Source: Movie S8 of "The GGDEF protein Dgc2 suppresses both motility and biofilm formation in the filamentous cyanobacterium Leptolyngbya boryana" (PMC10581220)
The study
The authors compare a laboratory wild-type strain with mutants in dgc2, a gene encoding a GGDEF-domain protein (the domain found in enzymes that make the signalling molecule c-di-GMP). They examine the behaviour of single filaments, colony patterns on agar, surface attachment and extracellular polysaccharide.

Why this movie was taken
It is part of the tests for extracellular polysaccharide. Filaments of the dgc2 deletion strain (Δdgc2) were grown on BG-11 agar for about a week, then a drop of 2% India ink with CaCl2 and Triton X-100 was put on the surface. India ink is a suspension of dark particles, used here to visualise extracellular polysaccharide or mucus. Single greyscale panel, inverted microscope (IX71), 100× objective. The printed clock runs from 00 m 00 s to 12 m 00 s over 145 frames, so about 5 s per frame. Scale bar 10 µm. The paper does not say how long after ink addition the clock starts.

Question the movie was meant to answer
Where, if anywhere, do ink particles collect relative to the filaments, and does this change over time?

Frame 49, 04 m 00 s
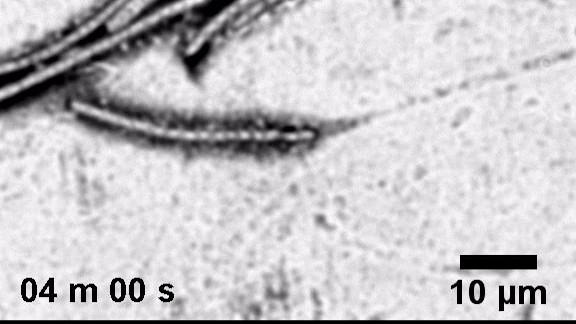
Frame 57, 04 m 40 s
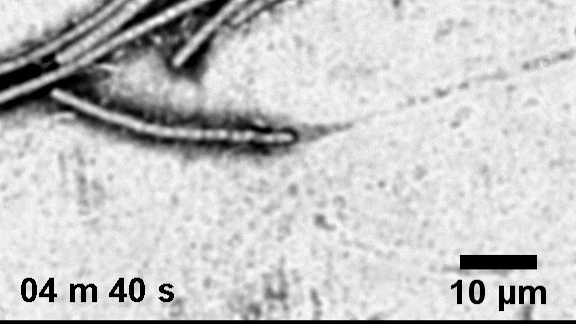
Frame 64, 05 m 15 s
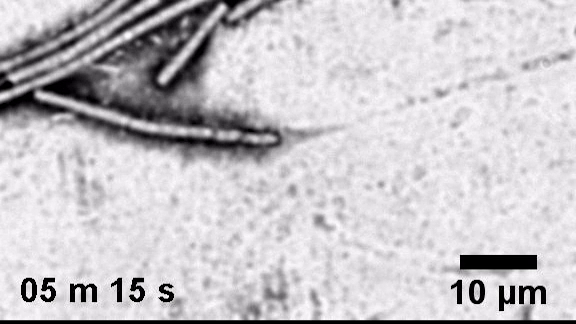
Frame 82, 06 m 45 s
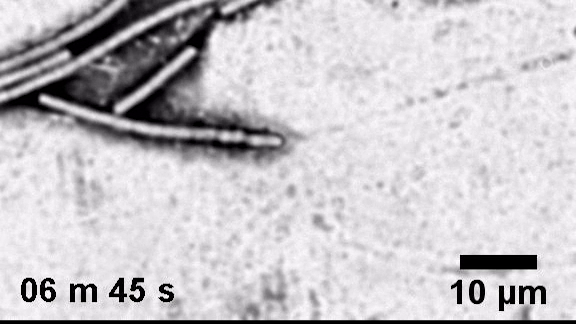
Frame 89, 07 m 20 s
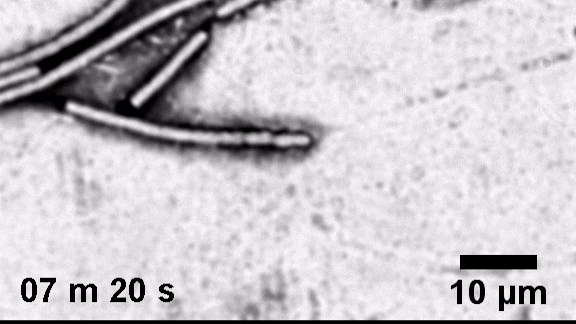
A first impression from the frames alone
The enclosed pocket fills with ink while three filaments bound it, then clears when the neighbour leaves. In the frames the pocket greys from about 04 m 00 s as the neighbour advances and is dark grey by 05 m 45 s to 06 m 45 s, while agar outside stays clear. Between about 07 m 55 s and 08 m 30 s, as the neighbour retreats and the free filament slides out, a pale area with a rounded edge opens inside it and spreads. The notes describe the filling but not this quick, nearly complete clearing. Gel-like mucus would be expected to leave ink behind, so this suggests a mobile liquid film held between filaments (inference). If so, part of the apparent mucus signal is capillary, and grouped filaments may share a wet film that could matter for gliding on agar.

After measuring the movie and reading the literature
Ink between gliding filaments comes and goes
In one event, a patch of agar between three gliding cyanobacterial filaments darkened with ink as they came together and paled again with little stain as they parted, so this ink is carried or held by the filaments and is not fixed in slime on the agar; whether a shared liquid film is needed is not shown.

What is missing comes first. There is one event, one ink movie, no inert fibres and no measure of film height, and the paper's Fig. 8 could not be opened. Capillarity and the origin of the fluid are therefore untested.

What is seen: in 1 of 1 event, the agar between the bundle, a short neighbour and the free filament darkens and then pales. A fixed window goes from about 220 to 79 and back to 217 while open agar hardly changes. Part of that minimum is the neighbour's own dark edge, 6-7 pixels away. Restricting the measurement to pixels at least 18 pixels from every filament, relative optical density still rises from 0.09 to 0.40-0.44 and falls to 0.15 by frame 106. The event is real. Focus correlates weakly with it.

Clearing leaves about 2% of the darkening, whereas an older trail holds a dotted stain for ten minutes. Ink in this pocket is therefore mobile. The pale edge advances at about 0.07 µm/s, close to the neighbour's retreat speed, so it is not a sudden collapse. Clearing is 1.6-2 times faster than filling and begins beside the free filament's vacated track, before the neighbour is far away.

The claim of a film held by the three-sided enclosure is weaker. When the free filament's open-side halo stands for all three filaments, overlap predicts the open pocket at frame 46 correctly and falls short by only about twofold when it is closed. The neighbour has a wider halo than that. At frame 78, 22 pixels from it, its unenclosed right side (0.39-0.43) is as dark as the pocket side (0.35-0.36). Overlapping mobile collars could therefore explain much or all of the filling. Nor is darkness set by the neighbour's position alone, and total ink began to fall while the pocket was still closed.

My reading is that ink-bearing fluid travels with the filaments and deepens where they meet (mobile ink about 0.85; merged capillary film beyond overlap about 0.45). The added drop with 0.05% Triton X-100 is the simplest source, but flowing polysaccharide is not excluded.

The paper reads the assay as stained viscous trails. The nearest opened paper, on Pseudanabaena, found the same ink recipe unreproducible and sometimes ink-excluding. What is left as new is a single time course of ink entering and leaving a space between moving filaments. It is a caution for reading such images: dark areas between filaments need not be laid-down mucus.

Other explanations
1. Overlapping collars or halos with no shared film (about 0.4). For: frame 46 is fully predicted (ratio 1.0-1.1); the neighbour's broad open-side halo. Against: ratio 1.8-3.0 at frames 64-102 if the free filament's halo is the standard, and at frames 90-98 the pocket side 22 px from the neighbour reads 0.43-0.85, against 0.08-0.38 on its right, though pocket-side pixels there also lie nearer the bundle. Not excluded.
2. Flowing, dilute polysaccharide carried by the filaments (about 0.3 as main source of the fluid). For: RCA-120 signal around Δdgc2 filaments (text). Against: nothing decisive; UEA-I signal is patchy and at aggregates. Not excluded.
3. Fixed gel filling the pocket (below 0.05). Against: about 2% residue; the old trail keeps stable dots for 10 min.
4. Focus or refraction alone (about 0.08). Against: flat agar, weak focus correlation. Refraction near filaments may add to the halos.
5. Fixed ink amount diluted by changing area (below 0.05). Against: a check.

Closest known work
PMC8365994 (opened), nearest: Pseudanabaena, same ink recipe; ink-stained trails not reproducible, some trails exclude ink, and highly soluble polysaccharide offered as a reason. Same: doubt about ink as a marker of fixed mucus. Left as new: ink filling and leaving a space between moving filaments, followed in time, 1 event.
PMC12956854 (opened): filaments leaving a drop for dry agar bend and slow by about 20%. Same: surface liquid matters for gliding. Different: no ink, no liquid between filaments in the passages read.
PMC12856891 (not opened, abstract opening only): capillary bridges respond to gap size; no cells.
PMC4613199 (not opened, abstract only): fluid film flow in a Bacillus swarm; other organism and scale.
Ten searches found no match; titles and abstracts of open papers only.

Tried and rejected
Withdrawn from my first draft: that overlapping halos were rejected (that test was contaminated by the neighbour's edge). Also withdrawn: the matched-geometry comparison (203 at frame 46, about 115 at frame 90) as proof of enclosure, since at frame 90 the neighbour is only 13 px from the window.
Rejected: focus or drift as sole cause; simple dilution; sudden dewetting snap.
Not claimed: that fresh trails keep no ink. The new track keeps 0.088 against offset controls 0.002 ± 0.023, about a third of the older trail (0.27-0.33); the traced line may miss some.
Ink-free halo check in Movie S1: magnification too low.

